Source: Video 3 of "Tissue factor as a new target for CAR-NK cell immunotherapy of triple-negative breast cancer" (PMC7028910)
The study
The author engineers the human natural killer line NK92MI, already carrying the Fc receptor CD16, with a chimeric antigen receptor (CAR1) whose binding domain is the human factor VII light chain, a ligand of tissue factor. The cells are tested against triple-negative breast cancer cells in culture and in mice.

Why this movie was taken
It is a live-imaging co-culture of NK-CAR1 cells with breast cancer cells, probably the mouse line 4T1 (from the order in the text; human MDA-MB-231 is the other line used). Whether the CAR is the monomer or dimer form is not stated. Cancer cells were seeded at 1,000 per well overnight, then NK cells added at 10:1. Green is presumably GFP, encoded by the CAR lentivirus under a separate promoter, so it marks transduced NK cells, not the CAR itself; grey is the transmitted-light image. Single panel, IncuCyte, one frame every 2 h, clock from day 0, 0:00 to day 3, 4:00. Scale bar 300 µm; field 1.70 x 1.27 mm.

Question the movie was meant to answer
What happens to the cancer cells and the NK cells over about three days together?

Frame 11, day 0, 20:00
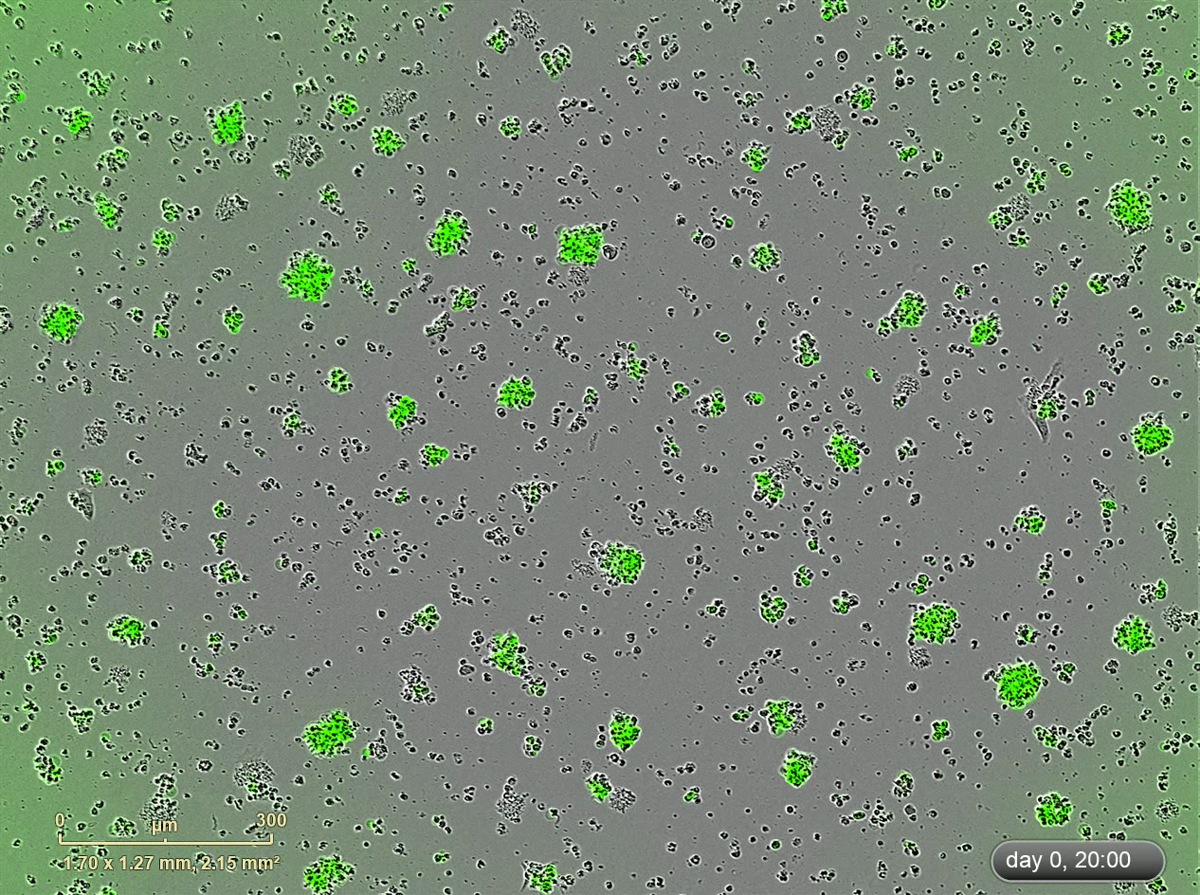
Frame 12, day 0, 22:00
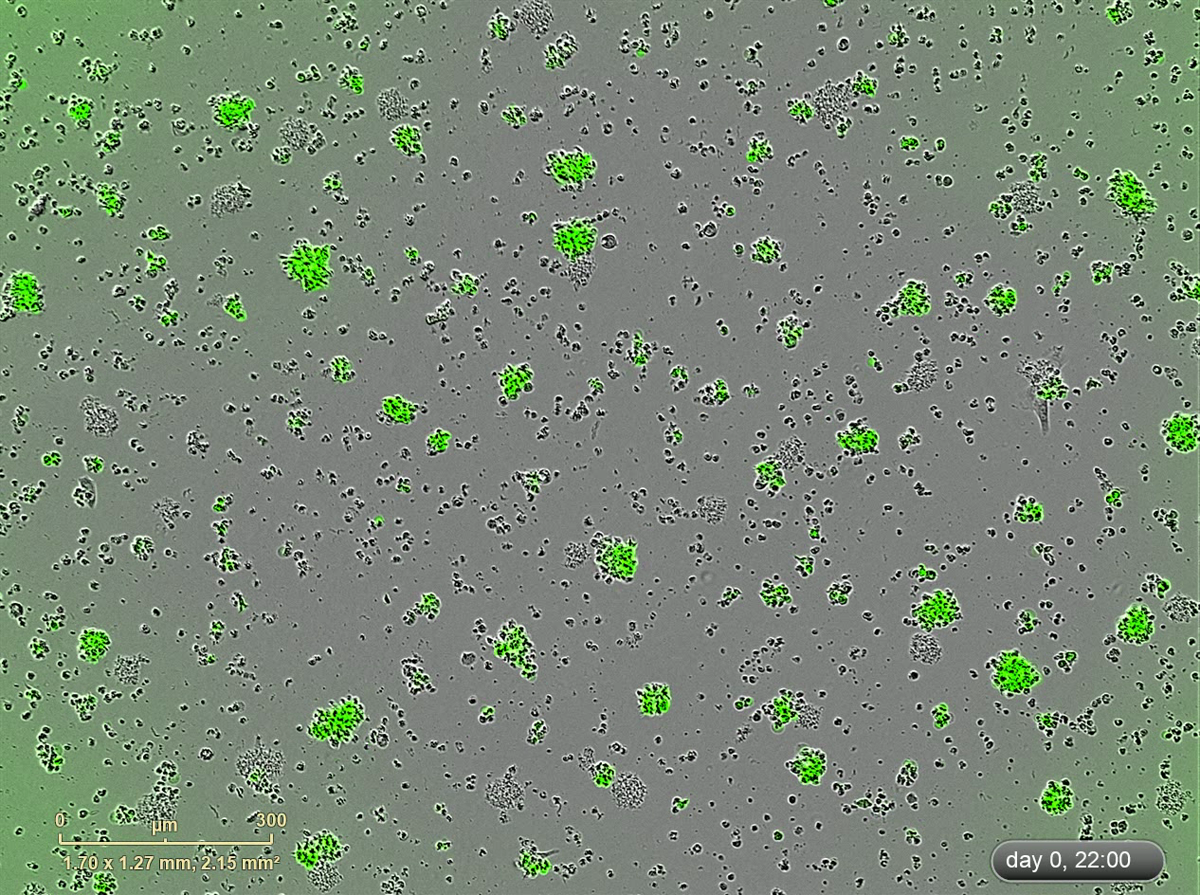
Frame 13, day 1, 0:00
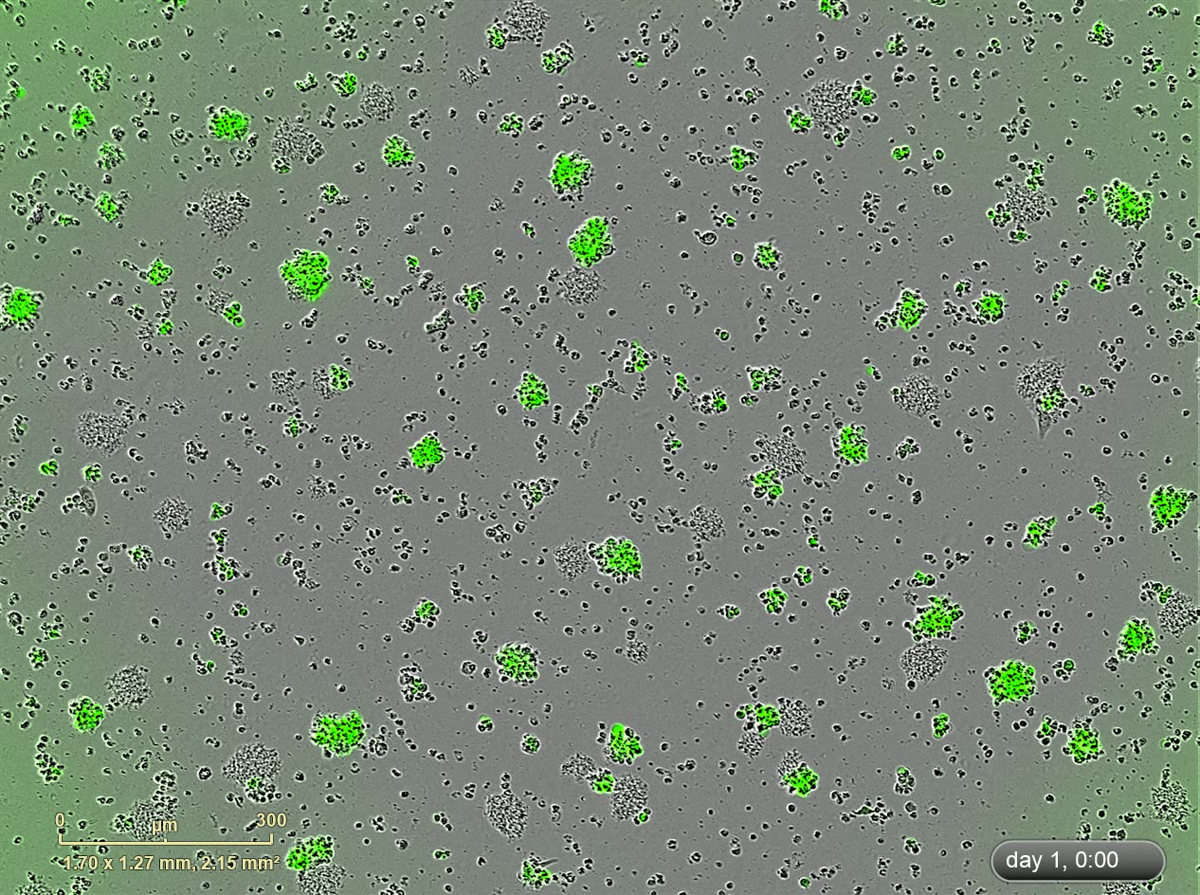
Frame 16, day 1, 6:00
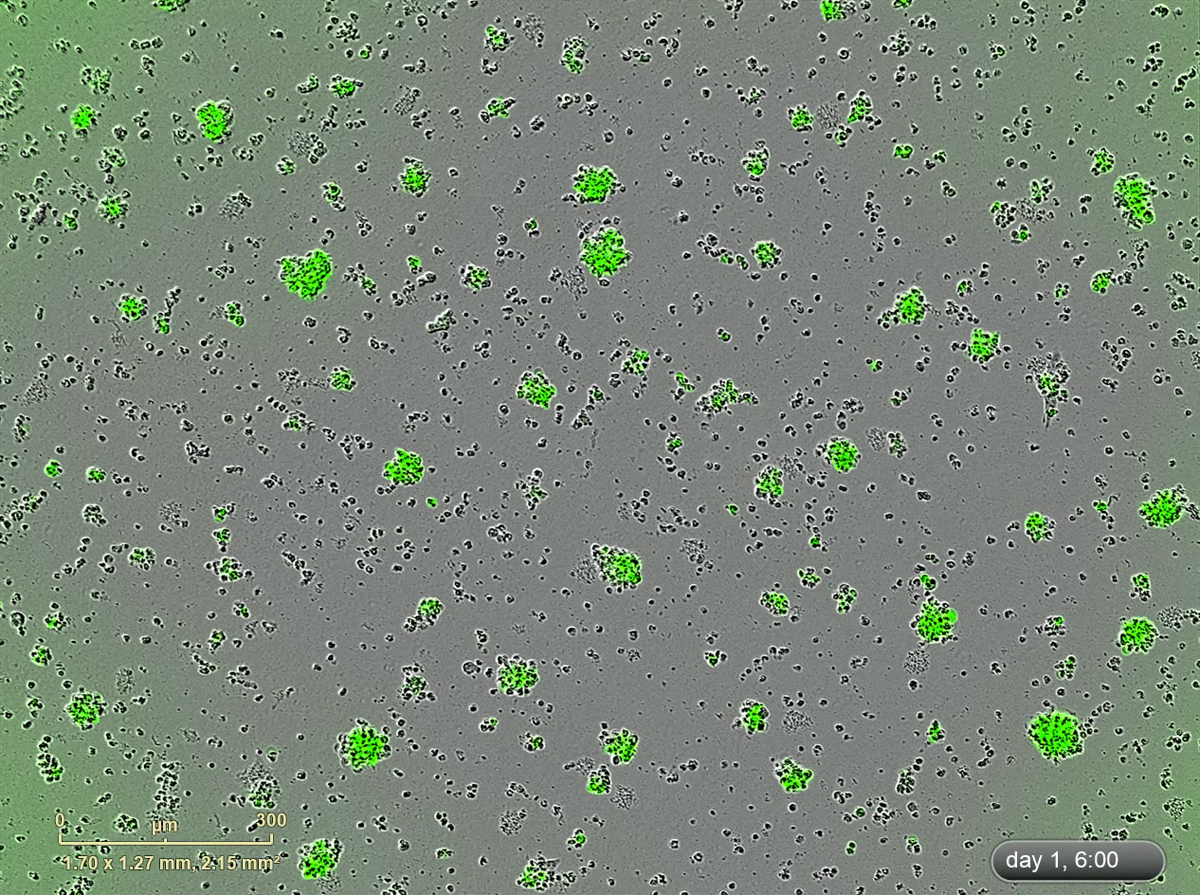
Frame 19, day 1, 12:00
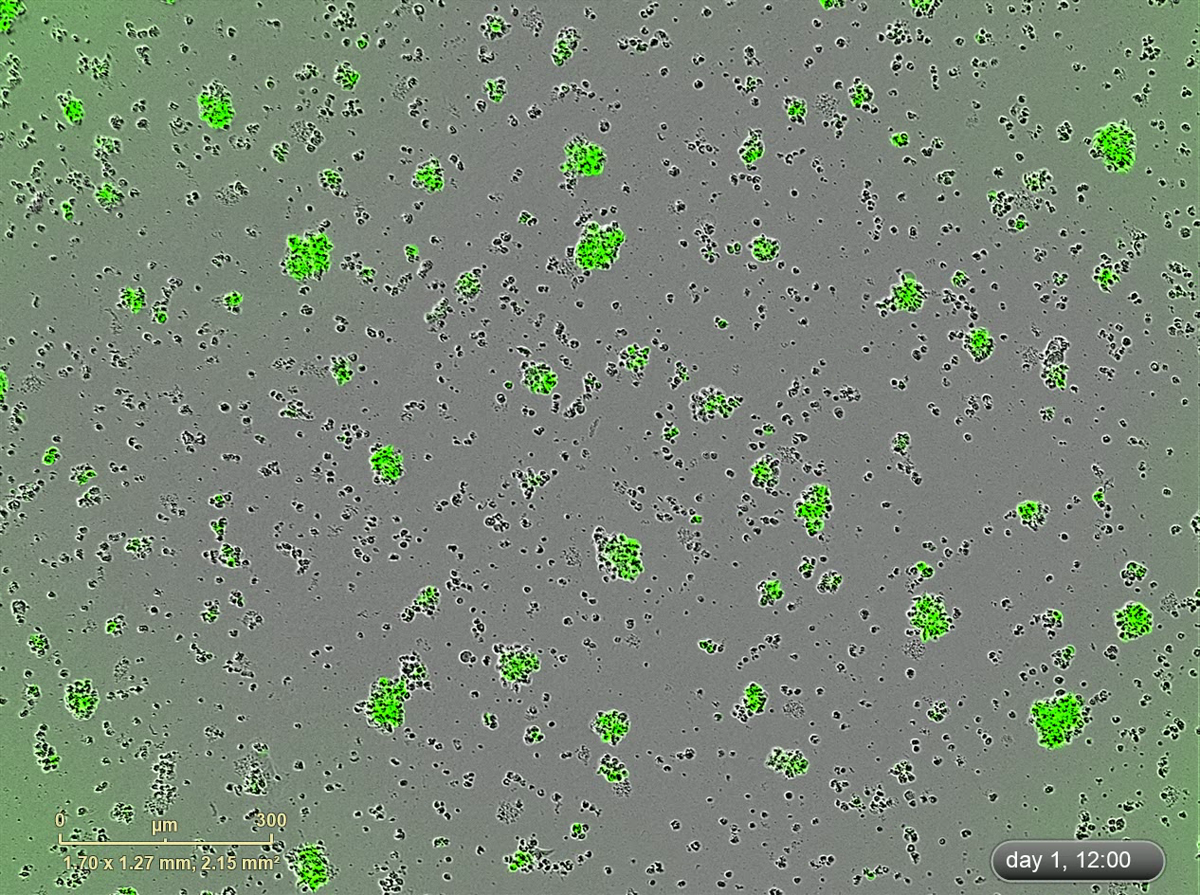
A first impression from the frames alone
Separate granular bodies shrink together within one 2 h interval while nearby single cells stay in place. Seen: at day 1, 2:00 the granular bodies are full discs or sheets. At 4:00 nearly all are small, sparse or faint, though they do not touch one another. Chains of loose round cells between them and the attached tapered cell keep almost the same positions, so a plate jolt or a field jump explains this poorly. Established: microbial colonies and biofilms can disperse in response to nutrient, oxygen or density cues. Inference: a signal or threshold shared across the medium released the particles. Dispersing cell debris should be less synchronous, but a focus change that affects only fine, low particles remains possible.

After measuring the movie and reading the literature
Contaminant-like colonies shrink together in two wells
In both mouse-tumour wells filmed (2 of 2; 0 of 2 human-tumour wells), patches of tiny grains that look like contaminating microbes grew for hours, then mostly began to shrink within about two hours of each other; why they shrank is unknown.

What cannot be tested comes first. Nothing was stained, cultured or sequenced, images are 2 h apart, and there is one well per condition. The grains are microbial by inference, and the cause of their shrinkage is unknown.

What is seen is solid. Patches of fine, unlabelled grains are nearly absent through day 0, 18:00, then enlarge to a median 2,805 um2 at day 1, 2:00. By 4:00, 24 of 24 tracked bodies are smaller, with a median ratio of 0.48. Bodies picked earlier show the same: 16 of 16 picked at frame 12 and 25 of 25 picked at frame 13. The first reader's account needs narrowing. Six of 24 had already peaked at 0:00, and the loss goes on for about 6 h, so this is a near-synchronous turn from growth to decline, not a one-step event. The field moves about 2 px and remaining grains stay sharp. Cell edges soften slightly, too little to explain a lasting loss.

Video 4, 4T1 with control NK cells, repeats it less tightly: 35 of 41 bodies picked at frame 13 shrink, median 0.72. Videos 1 and 2, with MDA-MB-231, show no discs and no shared drop. Shared stage jumps show that the four wells were scanned together. The bodies follow the two 4T1 wells, not the CAR; whether they came with the 4T1 cells, their medium or well position is untested. A carpet of grains later fills both wells. Microbial contamination is the best reading.

Release into the medium is only slightly ahead of killing with regrowth. Sparse particles rise briefly in both 4T1 wells and not in the MDA wells. Against release, the rise begins while most discs are still at maximum, is almost all in faint particles in the main movie, forms no plume, vanishes by frame 17, and is followed by about 20 h without bloom; cores thin as well as rims. The late increase begins near the plate move at frames 24-26; a causal link is untested.

The paper presents Videos 3 and 4 as killing and control, and no passage found mentions grains. Contamination in both does not explain their difference, but it weakens quantitative reading of these two videos.

Synchronised dispersal of microcolonies near host cells is known in Neisseria, and black-dot contaminants that later form biofilm are known. What is left is an unidentified case in two wells. Live/dead nucleic-acid staining, 16S sequencing and 5-10 min imaging would separate release from killing.

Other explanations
1. Killing or lysis (carried-over antibiotic, phage, toxic metabolite) with later regrowth, about 40%. For: steady halving per 2 h, thinning in core and rim, about 20 h without bloom, and penicillin/streptomycin, puromycin and G418 in the maintenance media. Against: a drug present from the start should not act suddenly after a day of growth; phage or a metabolite could. Whether antibiotics were in the assay medium is not stated.
2. Jolt, convection or medium exchange, about 12%. Against: no field jump, neighbouring cells stay put, decline lasts 6 h, MDA wells unaffected. No door or handling log is available, so not excluded.
3. Focus change, about 3%. For: slight fall in cell-edge sharpness. Against: sharp remnants, lasting loss, second well.
Rivals 1-3 and release share 100% for the shrinkage. 
4. For identity: non-living debris or precipitate, about 10%. Against: growth from almost nothing, then a carpet.

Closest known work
Nearest: PMC5383330 (opened, passages), Neisseria meningitidis microcolonies near live human cells disperse quickly and together, even without contact, through host lactate. Same: separate microcolonies in mammalian culture shrink together. Different: known organism, phase of about 20 min starting at about 4.5 h, cause tested; here about 6 h after about 26 h, organism and cause unknown.
PMC8445170 (opened, passages): same effect depends on bacterial concentration, pilus retraction and protein synthesis.
PMC7603027 (opened, passages): 'black dot' Ralstonia insidiosa in a penicillin/streptomycin hybridoma culture, mobile then attached dots and biofilm. Different: no synchronous shrinkage in the passages read.
PMC7768729, PMC8459498 (abstracts only): biofilm dispersal in other bacteria.
PMC7028910 (source, opened, passages).
Left as new: only the grow, shrink, pause, regrow record in an unidentified contaminant of 2 wells.

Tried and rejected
Field jump and focus as main cause: rejected. Selection of bodies at their peak: rejected by picking at f12 and f13. Particle plume around shrinking bodies: not found. Preference for GFP clusters: not found (median gap 35 px versus 41 px at random, p=0.26; 35% within 12 px), against the first reader's 'most next to GFP-positive clusters' for the whole field. The area detector misfires on tumour-cell sheets in Videos 2 and 4 after f24, so late comparison there is by eye. Not possible here: identity of the grains, instrument log, sampling finer than 2 h.

